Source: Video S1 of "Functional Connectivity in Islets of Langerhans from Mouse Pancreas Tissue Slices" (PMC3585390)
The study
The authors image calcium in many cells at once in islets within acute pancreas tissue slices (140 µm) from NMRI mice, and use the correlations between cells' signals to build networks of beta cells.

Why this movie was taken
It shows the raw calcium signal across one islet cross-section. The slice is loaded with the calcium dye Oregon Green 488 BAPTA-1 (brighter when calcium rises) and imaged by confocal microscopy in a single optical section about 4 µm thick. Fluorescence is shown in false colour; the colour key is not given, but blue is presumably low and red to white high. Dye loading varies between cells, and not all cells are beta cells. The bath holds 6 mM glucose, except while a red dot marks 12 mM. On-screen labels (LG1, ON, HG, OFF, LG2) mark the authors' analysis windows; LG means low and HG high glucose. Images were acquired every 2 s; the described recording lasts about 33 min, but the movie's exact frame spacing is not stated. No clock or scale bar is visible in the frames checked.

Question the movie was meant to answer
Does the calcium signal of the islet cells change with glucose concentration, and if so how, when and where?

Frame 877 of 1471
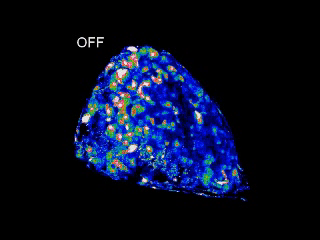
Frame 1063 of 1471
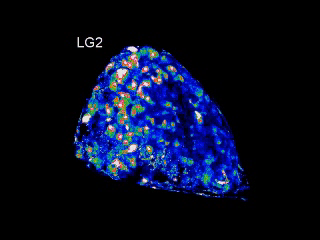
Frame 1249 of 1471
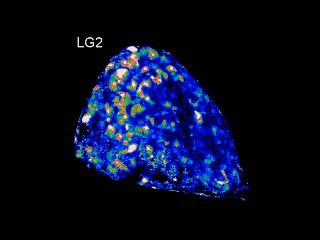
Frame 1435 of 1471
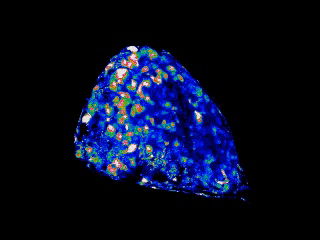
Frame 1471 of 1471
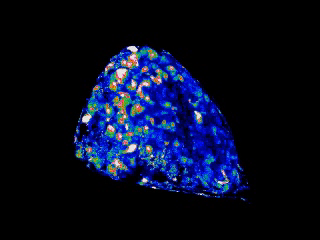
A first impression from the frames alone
Slow bouts after switch-off recur about every 100 frames in separate groups, each with its own phase. Seen (notes): back in 6 mM glucose, the far-edge pair peaks near 1060 and 1160, an upper-flank cell near 1100 and 1200, and a core-side flank cell near 1280 and 1385. Before switch-on, lower-core brightening near 100 and a local stir near 220 are similarly spaced, though not shown to be the same cells. Known: mouse islets can have slow oscillations lasting minutes that are linked to metabolism. Inference: cells near threshold may share a slow clock that falls out of phase once the common beat no longer binds them. Each group gives only two peaks, so the similar spacing could be chance.

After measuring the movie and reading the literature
Calcium bouts after glucose withdrawal, mostly not clockwork
After high glucose is withdrawn, 29 of 43 beta-like cell regions in one islet light up again at least once, but mostly only once or twice, at uneven and partly shared moments rather than on a common two-minute clock; one of 44 regions does keep a slow beat.

What cannot be tested comes first: one islet, no metabolic or voltage signal, cell type judged only from response. The cause of these bouts is therefore inference.

The bouts themselves are real. I converted the false colour to a monotonic scale and measured 140 cell-sized regions. The far-edge pair peaks at frames 1066-1069 and 1156, the upper-flank cell at 1105 and 1195, and a core-flank cell at 1285 and 1378, much as the first reader saw. Regions that ignored glucose stay flat at the 1060 and 1156 events, none of 64 rises at frame 1150, and drift is at most 0.21 pixel.

A 100-frame recurrence (about 133 s) is not the rule. Of 43 beta-like regions, 29 had a bout after frame 985, but only 5 had more than two. Intervals ran from 72 to 284 s, and after a pair about 100 frames apart the next bout was missing in 7 of 8 cases. An autocorrelation that finds the 16 s high-glucose beat in 36 of 43 finds a repeat in three afterwards. The excess of intervals near 133 s weakens from p=0.03 to 0.11 when shared pairs are counted once.

Two results go against calling this simply random. Intervals are more even than random placement gives (p about 0.001); a recovery time after each bout might explain that, but I did not model it. And one region, x160 y140, fires five times after withdrawal at 132-172 s intervals, beats all 20,000 noise runs, and survives correction for 44 regions (0.013 in the shorter window). It is not rhythmic in high glucose.

Separate phases are not supported either. Nine of 43 regions start rising together at frame 1150, against five by chance at the 99th percentile. Thinning close neighbours leaves 5 of 29 against four (p=0.007), so part of the effect is local. Far-edge, dim-half and core-flank cells all join. The upper-flank pair does peak at other times.

The source paper plots the shared events as mean-field bumps near 1420 and 1560 s and mentions transients after return to baseline. Across nine islets its low-glucose correlations afterwards hardly depend on distance. The nearest paper, PMC3554663, describes one or a few such transients of up to 100 s; PMC8021717 reports slower, phase-shifted oscillations, present also at 6 mM. What is left as new is per-cell timing in one islet and one rhythmic region.

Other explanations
1) A slow clock shared by many cells, out of phase. FOR: CV below random (p about 0.001); p=0.03 excess near 107-160 s, 0.11 after removing shared pairs; 7/44 ROIs slowly modulated in HG, lags mostly about 190-270 s, uncorrected. AGAINST: 1/44 periodic in LG2, next bout missing in 7/8, onsets partly shared. About 0.1.
2) One intrinsically slow cell, with the rest sporadic. FOR: (160,140) survives correction for 44 regions (0/20,000; 0.013 in the shorter window). AGAINST: not rhythmic in HG (AC 0.11, p=0.58); one ROI; two of its bouts (1051, 1159) coincide with or precede shared events; null is AR1 only. About 0.6 for this one region; compatible with the main account.
3) Motion, focus or codec. AGAINST: 0/64 nonresponders rise at 1150, drift <=0.21 px, the published mean field has matching bumps. Under 0.03 for the named bouts; likely for the small 1015-1021 and 1340s bumps.
4) Non-beta cells active in low glucose. FOR: rim ROIs (98,165), (110,170) fire repeatedly with little or no glucose step; (150,49) fires repeatedly in LG1. AGAINST for the far-edge pair, upper flank and (160,140): they show the glucose step. Some rim cells only.

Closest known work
Nearest: PMC3554663 (opened), same group and preparation: 'Occasionally, a single or a few transient increases with superimposed oscillations, and lasting for up to 100 seconds' in beta cells after return to baseline. Same phenomenon, glucose steps and duration; no interval or phase analysis in the passages read; it says slow oscillations were only exceptionally observed. Left as new: the interval and co-onset counts in one islet, and one rhythmic region.
PMC8021717 (opened): slices; slow beta-cell oscillations, also in basal 6 mM, phase-shifted between cells. Same idea as the first reader's; differs in duration (5-15 min quoted against about 2.5 min) and in being islet-wide.
PMC8988149 (opened): deactivation in NMRI and other strains; passages found do not treat later bouts.
PMC3585390: source, opened.
Not opened, openings seen only: PMC2793028, PMC11820133, PMC3332096.

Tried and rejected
Common LG2 period by autocorrelation (3/43; the same test finds the 16 s beat in 36/43). Interval shuffle: p=0.03, 0.11 after merging shared pairs, but CV p about 0.001 against pure randomness. Independent phases by circular shift: rejected, more weakly after thinning neighbours (5/29, p=0.007). My first claim that the (160,140) rhythm could not survive correction: withdrawn after 20,000 runs. My claim that its rhythm runs through HG: rejected (p=0.58). Wave fit: none at 1057 or 217; at 1153 R2 0.56, p=0.02, one of three tested and within 1-2 sampled frames for most cells, so not claimed. First mean trace discarded, label contamination.

